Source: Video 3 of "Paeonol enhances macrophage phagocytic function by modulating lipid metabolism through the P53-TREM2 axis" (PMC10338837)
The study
The authors use RAW264.7 cells, a mouse macrophage line, to test how paeonol, a plant compound, affects phagocytosis and lipid metabolism, and whether P53 and TREM2 are involved.

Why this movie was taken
It is one of a set comparing untreated, LPS-treated and LPS plus paeonol-treated cells. Here unmodified cells (no gene knockout) had 3 days of LPS (0.2 µg/mL) with paeonol (600 nM). Zymosan (yeast-derived) fluorescent bioparticles were then added and one field was filmed at once on a laser scanning confocal microscope, in 5% CO2. The frames seen are a single greyscale panel with no fluorescence colour, clock or scale bar. The methods give one image every 5 s for 30 min, but this file has 143 frames, fewer than that would produce, so the exact time span is unsure.

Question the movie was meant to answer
How do macrophages given LPS together with paeonol behave when zymosan particles are present around them?

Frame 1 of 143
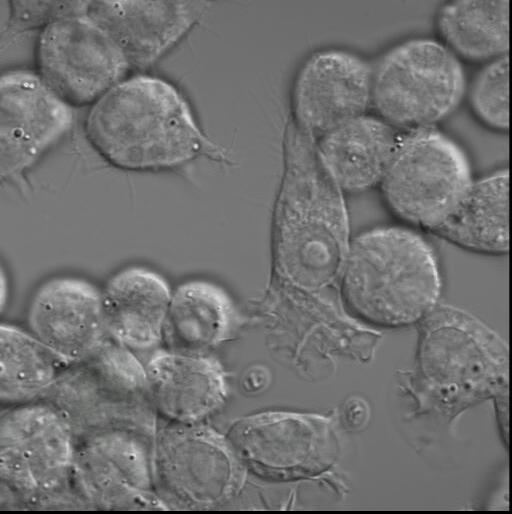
These are RAW264.7 macrophages, adherent phagocytes that probe their surroundings with actin-driven ruffles and filopodia. In other work, they bind zymosan's yeast-wall glucans and mannans through receptors such as Dectin-1, with TLR2 adding inflammatory signalling. Actin then pushes membrane around the particle as a phagocytic cup, which closes into a phagosome that fuses with lysosomes. Three days of LPS, acting through TLR4, can reshape both this uptake and lipid storage. The experiment asks how the cells handle particles when paeonol has been present too; one movie cannot separate the two drugs' effects.

At the start the population is mixed. Many cells are round and clustered, with few large protrusions, while others are spread and polarised. The long cell in the middle has a clear nucleus with a prominent nucleolus and a broad, folded ruffling front, and its neighbour to the right extends a thin lamella. Fine filopodia radiate from the upper-left cells. Two small round bodies, probably zymosan from their size and yeast-like look, lie outside the cells, one almost touching the tip of a spread cell. Refractile granules inside many cells could be lipid droplets or vesicles; without a lipid stain I can't tell. No engulfment is evident yet.

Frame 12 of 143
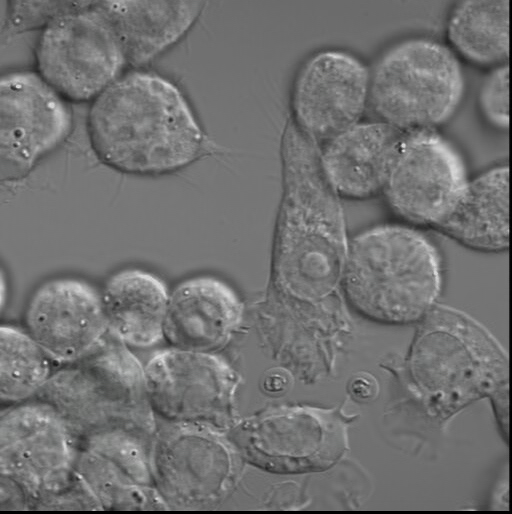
The macrophages are rapidly remodelling their actin-rich edges around the particles, but none has started to engulf one. The long cell's broad fold collapses and its side extension withdraws. The front is rebuilt as narrow, crumpled ruffles reaching toward the gap between the two particles, while its nucleus shifts slightly forward. This probably reflects Rac-driven actin assembly in some places and retraction in others. Whether the particles guide it is unclear, since ruffling was already under way.

The spread cell below pulls in its lower projections, while spikes at its upper corner reach up to, or very near, the right-hand particle. No cup surrounds it, so this could be probing or a first tether. Both particles drift a little and come into sharper focus, which suggests they are settling and not yet firmly held. Elsewhere, the blunt projection of an upper-left cell shrinks to fine filopodia, so protrusion turnover also occurs far from these particles.

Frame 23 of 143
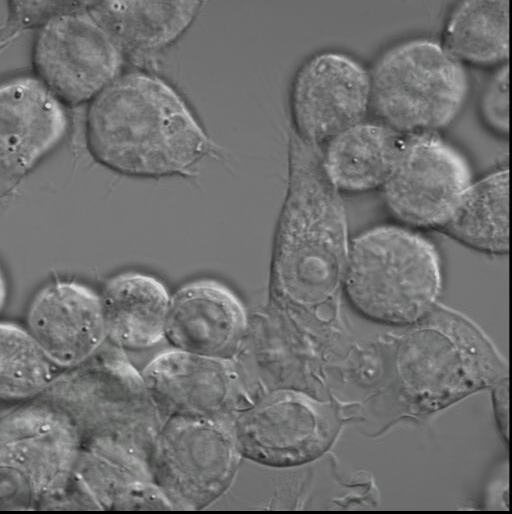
The macrophages have moved from probing to covering the particles. The long cell's ruffling front spreads over the left-hand particle, which dims beneath the folds and can no longer be picked out, leaving only a bright patch among them. The same cell sends a thin, wavy veil sideways, which reaches the right-hand particle midway through the interval. The cell to its right then pushes a smooth-edged lamella up to the particle's other side as its nucleus shifts the same way. Between the two, the particle blurs into a few bright grains, drawn slightly away from the lower cell's spikes. Which of the two is covering it can't be told yet; the lower cell's contact did not lead to capture.

This fits receptor-triggered actin assembly building phagocytic cups, but sealed phagosomes are not shown: membrane may only overlie the particles, and defocus would blur them too. A clear round vacuole also appears beside the long cell's nucleus. Because it lacks the particle's granular core, it is probably a macropinosome, fluid trapped by collapsing ruffles. Beyond the lower cell, a broad thin sheet, from a cell whose body is not in view, crumples into folds with no particle visible near it.

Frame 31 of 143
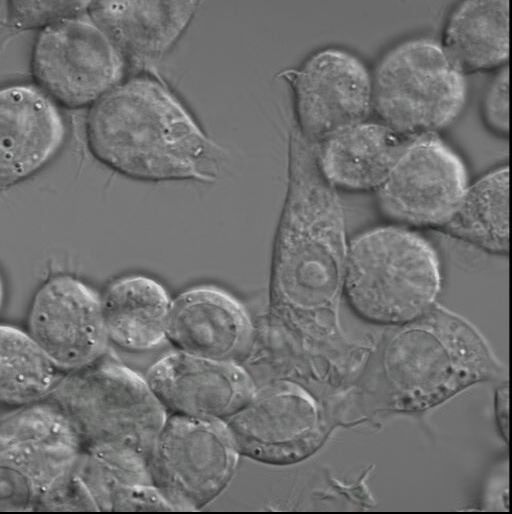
The long macrophage and its right-hand neighbour now meet over the particle site, and the right-hand zymosan can no longer be told apart from their overlapping folds. Its last bright grains gather in the corner of the long cell's advancing lobe, pressed against the neighbour's smooth edge, and then fade into crumpled ridges there. This tilts the case toward the long cell as the one covering it, but the particle may only be trapped between the two cells, lie under membrane or be out of focus. The neighbour's nucleus edges toward the contact, while its dark granules lie along its lower and rear side.

The central cluster cell pulls its pointed corner in and rounds up, so capture is not drawing in every nearby cell. Far from these particles, a round cell at the top sprouts a curled ruffle, and an upper-left cell gains a clear vacuole behind a widening tip, perhaps a macropinosome. The long cell's vacuole has become less distinct, which could mean shrinkage, fusion or a focus change.

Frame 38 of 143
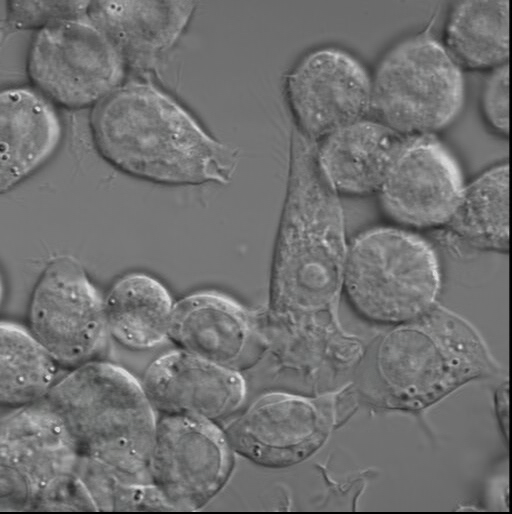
The contact over the particle site is breaking up as each macrophage reorganises its own edge. The long cell pulls in much of its spread front and gathers a curled, rounded fold on its right side, while the right-hand neighbour's lamella retreats to a smoother margin and a gap opens between them. The fold could be membrane closing around a zymosan particle or only a collapsing ruffle; with no distinct particle inside it, capture remains unproven.

The lower cell now carries a small ribbed fan beside this gap, so its earlier rounding was not a lasting withdrawal. A cluster cell next to the long cell also pushes a thin lamella toward it, so several cells are exploring the same small area.

Far from these particles, the upper-left cell lengthens its tip into a forked, cup-like ruffle as its vacuole fades, and a rounded cell at the left bulges upward. Such remodelling without a visible particle suggests ongoing probing, perhaps with fluid uptake.

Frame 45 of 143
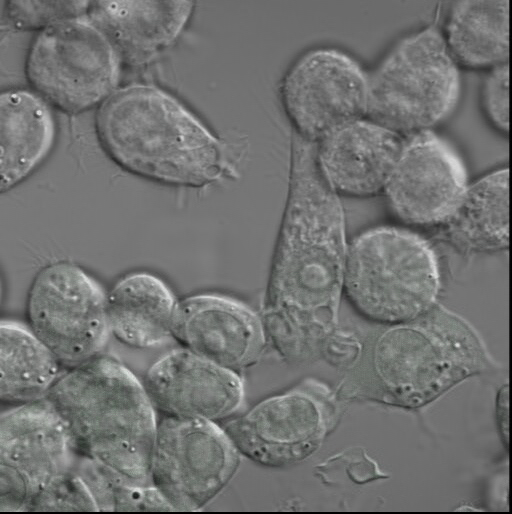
The macrophages are turning open ruffles into enclosed-looking compartments, which favours fluid uptake alongside any phagocytosis. The upper-left cell gives the clearest sequence: its forked cup shortens and folds inward, leaving a small clear vacuole just behind the tip, probably a macropinosome pinched off as the ruffle's rim closed. Beyond the lower cell, the crumpled sheet bends one edge round into an open ring, which resembles a circular ruffle. The long cell draws its ragged front into a more compact edge, and several rounded, clear-centred compartments now lie between that edge and the nucleus. These could be macropinosomes or spacious phagosomes; none shows a recognisable zymosan core. Its curled fold on the right persists as a rounded body with curved inner edges, so it is more than a fleeting ruffle, but a sealed particle still can't be confirmed.

Nearby, the cluster cell withdraws the lamella it had sent toward the long cell, and the lower cell's ribbed fan broadens and folds back against its body. The left cell's upward bulge also subsides, so many of these protrusions are short-lived probes. A diffuse fluorescence switches on in every cell part-way down the last frame, an acquisition or display step, so the lack of visible particle fluorescence until now says nothing about the zymosan.

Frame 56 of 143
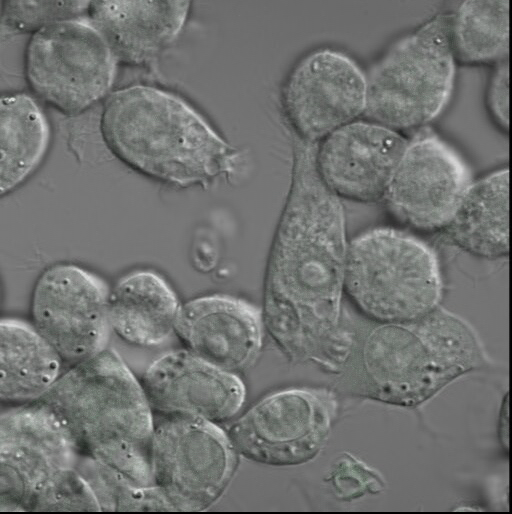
The long macrophage's curled fold loses its closed outline, so it was probably a ruffle or an unsealed cup and not a finished phagosome. It stays rounded at first, then breaks into crumpled ridges at the same front corner; no zymosan core is revealed, though the folds could still hide one. Behind this front, a granular, rounded compartment becomes recognisable on the left, nearer the nucleus than the spot where the left-hand particle was covered. It could be that particle drawn inward. The clear vacuole on the right becomes smaller and less regular, which could be shrinkage or a focus change.

Fresh particles are meanwhile sinking into the open space above the lower-left cluster: a blur sharpens into an oval, bright-centred body with a smaller one beside it, probably zymosan. No cell touches them yet, so contact here depends on settling as well as on cell reach.

The lower cell reabsorbs its fan, while the ring-shaped ruffle beyond it thickens around an open centre. The right-hand neighbour's nucleus shifts back toward the long cell. The upper-left cell's tip splits into short spikes, continuing its particle-independent probing.

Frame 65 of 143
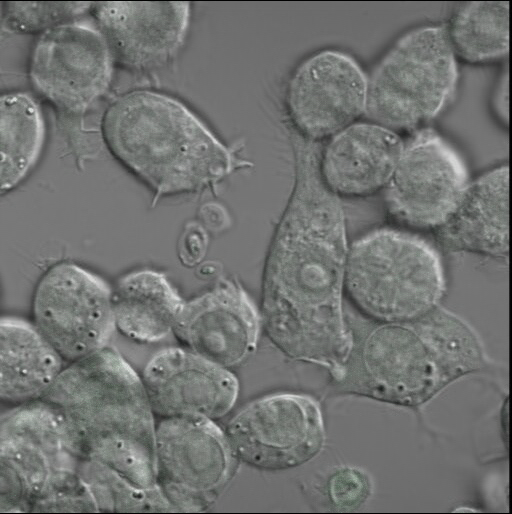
The macrophages on both sides of the newly settled particles are extending actin-rich protrusions into the space around them, but none has captured one. The nearest cluster cell, smooth-edged at first, progressively raises a ridged, spiky ruffle on the side facing the smallest particle and stops just short of it. Across the gap, the upper-left cell exchanges its ragged tip for straight spikes, with new ones along the margin nearest the round particle. Filopodia like these can make first contact before a cup forms. The particles sharpen and drift together, so they are still settling and not being pulled in. The smallest one now fluoresces above the medium, which supports its being labelled zymosan and shows that the label can be seen outside a cell. Directed sensing is only a guess: a rounded cell farther up also pushes out a thin, spiked lamella away from them.

The long cell compacts its front into a smooth edge ending in a small knob, and the lower cell loses its remaining frill; neither protrusion shows a zymosan core, so this looks like ruffle withdrawal. The long cell's left compartment, however, now holds bright internal grains and is a candidate phagosome for the first left-hand particle. Beyond the lower cell, the ring-shaped ruffle closes into a compact disc brighter than the cell bodies, perhaps a very large macropinocytic cup or a contracting cell end.

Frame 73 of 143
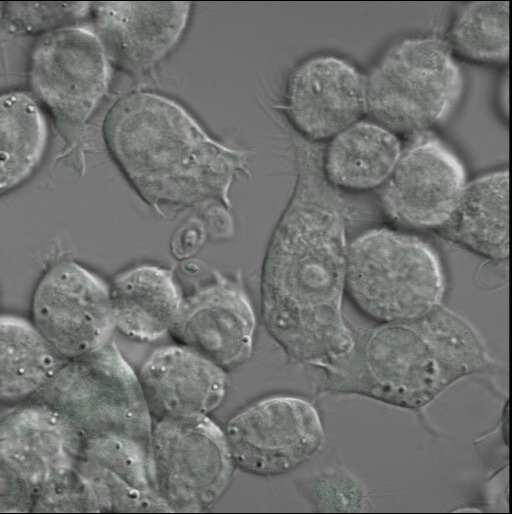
The upper-left macrophage closes the gap to the settled particles by advancing its own edge, and it now touches or slightly overlaps the round one. Its separate spikes give way to a broader, scalloped front as membrane fills in between them, probably because branched actin is assembling between filopodia. The round particle barely moves as the margin reaches it, so the cell is not reeling it in. This slightly strengthens the case for directed sensing, but no arms wrap the particle and no cup is visible. The oval particle remains outside. The smallest slips sideways along the opposing cluster cell, whose ruffle thins to a few spikes, so that cell has no firm grip yet.

The long macrophage folds its terminal knob back into a curled edge. Its granular left compartment becomes more distinct, with two or three bright grains inside a darker rim, which strengthens the case for an internalised particle. It does not yet fluoresce above the cytoplasm. The clear, round vacuole by the nucleus is the one already present there; it has lasted without gaining a core, which fits a macropinosome. The disc beyond the lower cell blurs, with fine fibres radiating from it, as if a contracting cell part were leaving the surface or the focal plane.

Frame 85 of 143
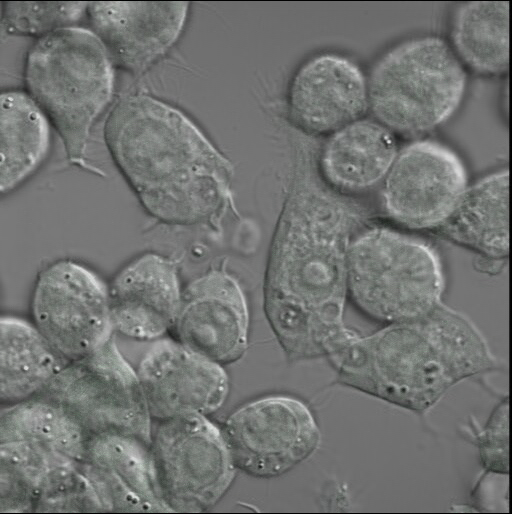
The upper-left macrophage has failed to hold the settled particles, so its contact with the round one was overlap or a weak tether, not the start of uptake. The round particle moves clear toward the long cell and blurs. The oval one fades until it can't be identified; with no membrane wrapping it, it probably left the focal plane. The cell's arched front fills in to a rounder edge with a few bundled spikes at the corner nearest the particles, and a large rounded compartment appears just inside. Both particles were still outside then, so it is probably trapped fluid. The smallest particle drifts away from the cluster as the middle cluster cell bulges after it and extends a fine curled process that stops just short. Receptor binding may not have built enough contacts to resist drift.

The long macrophage unfolds its curled edge into a lobe over its neighbour, which withdraws its pointed lamella. Under this overlap, beside the corner where the fold had been, a round compartment with a bright core comes up inside the neighbour's tip. It could be the first right-hand particle, taken by this cell after all, though entry was hidden. The long cell's clear vacuole persists, and its granular left compartment becomes rounder with bright grains in a dark rim, probably a phagosome from the earlier particle site.

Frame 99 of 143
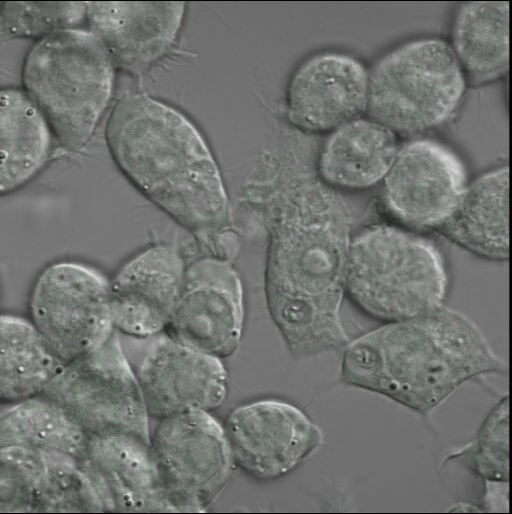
The two macrophages that met over the first particle site separate, and each keeps a granular compartment inside it, the best evidence yet for phagocytosis. As the long cell withdraws its lobe, its neighbour's corner rounds up around an oval compartment with a textured core, which moves with this cell. The long cell's compartment also shows a sharper boundary and bright internal grains, and late in the interval its core begins to fluoresce above the surrounding cytoplasm, as labelled zymosan would. Both are probably phagosomes holding the original zymosan, though entry and sealing were not seen directly.

The long cell's clear vacuole becomes faint and narrow, perhaps by shrinkage or a change of focus, and a new ruffling sheet grows from its opposite flank toward the upper-left cell, so its protrusive activity has changed sides.

That upper-left cell elongates again, joining the cluster through bundled spikes and a looped fold. The smallest particle blurs and is lost among them and the round one blurs further, so their capture remains unproven.

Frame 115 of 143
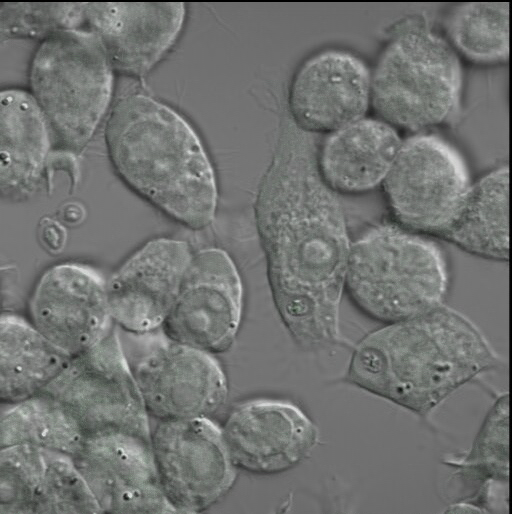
The two macrophages from the first particle site keep their compartments as their edges are rebuilt, which strengthens the case that these are phagosomes and not transient folds. The long cell's now fits more tightly around a granular core, whose fluorescence climbs to more than twice that of the brightest surrounding cytoplasm, as expected for labelled zymosan. Its neighbour's becomes rounder around a textured core no brighter than cytoplasm. The brightening could reflect focus, since this is a thin optical section, as well as any chemical change inside the phagosome. Tightening could reflect fluid loss during maturation, though focus also affects the outline. The long cell's clear vacuole becomes distinct again as a separate body, so it had not fused with the phagosome. The long cell withdraws its flank ruffle and narrows upward, and a thin strand links it to the neighbour.

A second pair of zymosan-like particles sinks into focus below the upper-left cells. The tapered cell nearest them turns small spikes into a two-pronged, cup-like protrusion opening toward them, but the cup is empty and short of contact. It could be directed sensing or another particle-independent ruffle.

The elongated upper-left cell lets go of the cluster and rounds its tip. Its looped fold disappears without exposing a particle, so uptake there remains unproven.

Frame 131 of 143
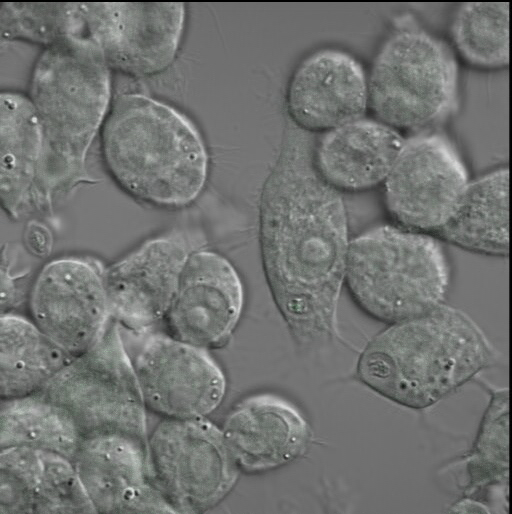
The tapered macrophage abandons its cup without closing it on a particle. One prong lengthens until it meets the outline of the round zymosan-like particle early on, and within a few frames that particle blurs while its partner stays distinct outside the cells. The prongs thin and fold back into spikes, then a broader, thin sheet with pointed corners spreads from the same edge, probably as branched actin fills in between the spikes. Its left neighbour also extends pointed projections downward. A lower spike keeps reaching into the gap between the two particles. The blur could mean the round particle was lifted by this touch or simply drifted in height; a weak tether is possible, and uptake is not shown.

The long cell and its neighbour keep their granular compartments as their outlines smooth and the neighbour shifts slightly, further support for stable phagosomes. The long cell's core stays bright. The neighbour's textured core sits within a clear rim, so continuous tightening is not evident there.

The elongated upper-left cell rounds up further, while the middle cluster cell replaces its smooth upper edge with a blurred, veil-like ruffle, probably rising out of focus. Probing therefore continues, even though some cells already appear to have fed.

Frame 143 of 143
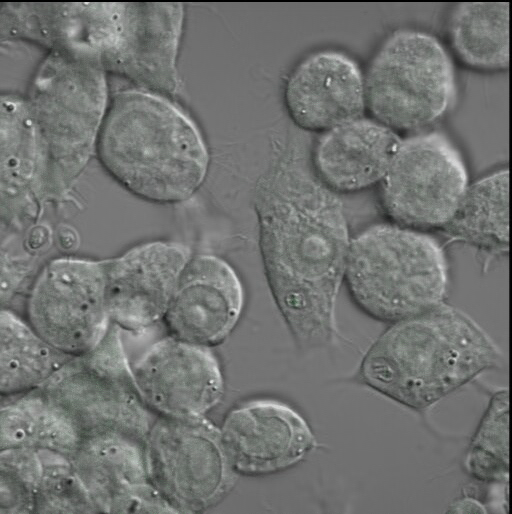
The tapered macrophage and its left neighbour end the movie probing the second zymosan pair, not engulfing it. The thin sheet retracts into a fringe of short filopodia, and one fine process stretches down to touch, or nearly touch, the oval particle. That particle hardly moves, so it may be tethered but is not being reeled in. The round particle sinks back into focus beside it, still outside the cells, so its earlier blur was a change of height and not the start of uptake.

The long cell and its neighbour keep their granular compartments to the end, which supports stable phagosomes. The long cell's core fluoresces about three times as strongly as the brightest surrounding cytoplasm, good evidence for labelled zymosan inside its outline. The neighbour's core stays near cytoplasmic level, and the free pair glows only weakly above the medium, so particles may carry unequal label or lie at different heights in the optical section. The neighbour's core keeps a clear rim while its grain pattern shifts, as if the particle turns inside. The long cell ruffles anew along its upper flank.

Overall, LPS-plus-paeonol macrophages here stay motile and two probably took up particles, while most contacts brought no visible capture. Whether paeonol changes this efficiency requires the comparison movies.

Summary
RAW264.7 macrophages constantly rebuild their actin-rich edges, so they meet particles by ruffling and probing as well as by particles settling near them. At 5 s per image, the movie spans about 12 min; another movie of the set has 360 frames, exactly 30 min at that rate. At frame 1, two zymosan-like particles lie outside the cells. By frames 18–23 the long cell's ruffles cover the left one; the right one blurs between the long cell's veil and its neighbour's lamella. In the long cell, a granular compartment is recognisable by frames 51–58 and clear by 65–73. In the neighbour, one comes up at frames 80–90, where the two cells overlap. Both persist to frame 143, so they are probably phagosomes. Elsewhere, the upper-left cell turns a cup into a small vacuole (frames 38–45), probably by macropinocytosis, then reaches newly settled particles (frame 73) but loses them by frame 85. Beyond the lower cell, a sheet folds into a ring and closes to a disc (frames 42–65) before fading. The tapered cell opens a cup toward a second pair (frame 115) but ends with only filopodial contact. Many rounded cells stay largely in place.

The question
The movie answers partly. Macrophages given LPS with paeonol remain motile and explore particles, and two probably engulf one each: compare the free particles in frame 1, the covering in frames 18–31 and the compartments in frames 65–143. At 5 s per image, the compartments become recognisable roughly 3 and 5 min after covering. That fits RAW264 cells elsewhere, which showed zymosan cups at 2–3 min and a nascent phagosome at 6 min (PMC4502309). Entry and sealing were not seen directly. From about frame 94 the long cell's core fluoresces above its cytoplasm, reaching about three times the brightest cytoplasm nearby by the end, which supports zymosan cargo there. Fluorescence is only displayed from frame 45, so its absence earlier means nothing. Other contacts brought no visible capture (frames 73–85 and 115–143), and the fate of the smallest particle is unknown. One field cannot show whether paeonol raises or lowers uptake, or involve P53 or TREM2; that needs counts against untreated and LPS-only cells.

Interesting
1. The long cell's cargo brightens from about frame 94, some 6 min after it was covered, while its neighbour's stays near cytoplasmic level. Acidification could do this if the dye is pH-sensitive, but the smallest free particle also shone outside any cell (frames 61–82), so the dye does not need a phagosome to be seen. Focus or unequal labelling is at least as likely. Confidence is low. Test with ratiometric pH imaging, bafilomycin, a lysosomal marker and three-dimensional stacks.

2. Both probable captures were by spread, ruffling cells, while rounded neighbours took up none visibly. The right-hand particle lay between two such cells: the long cell's fold held the site at frames 34–56, yet the compartment emerged in the neighbour. Cells may compete for cargo, or the fold may only have overlain it. Confidence is low to moderate with so few events. Test by scoring shape and contacts before uptake across many fields, with membranes labelled in different cells and Rac inhibition.

3. Contact often failed: particles drifted off or stayed at filopodial tips. Receptor engagement may fall below the threshold for a cup, or contact may only be overlap in projection. I am fairly sure no capture was visible, unsure why. Test with three-dimensional imaging of labelled Dectin-1 and actin, plus Dectin-1 blockade.

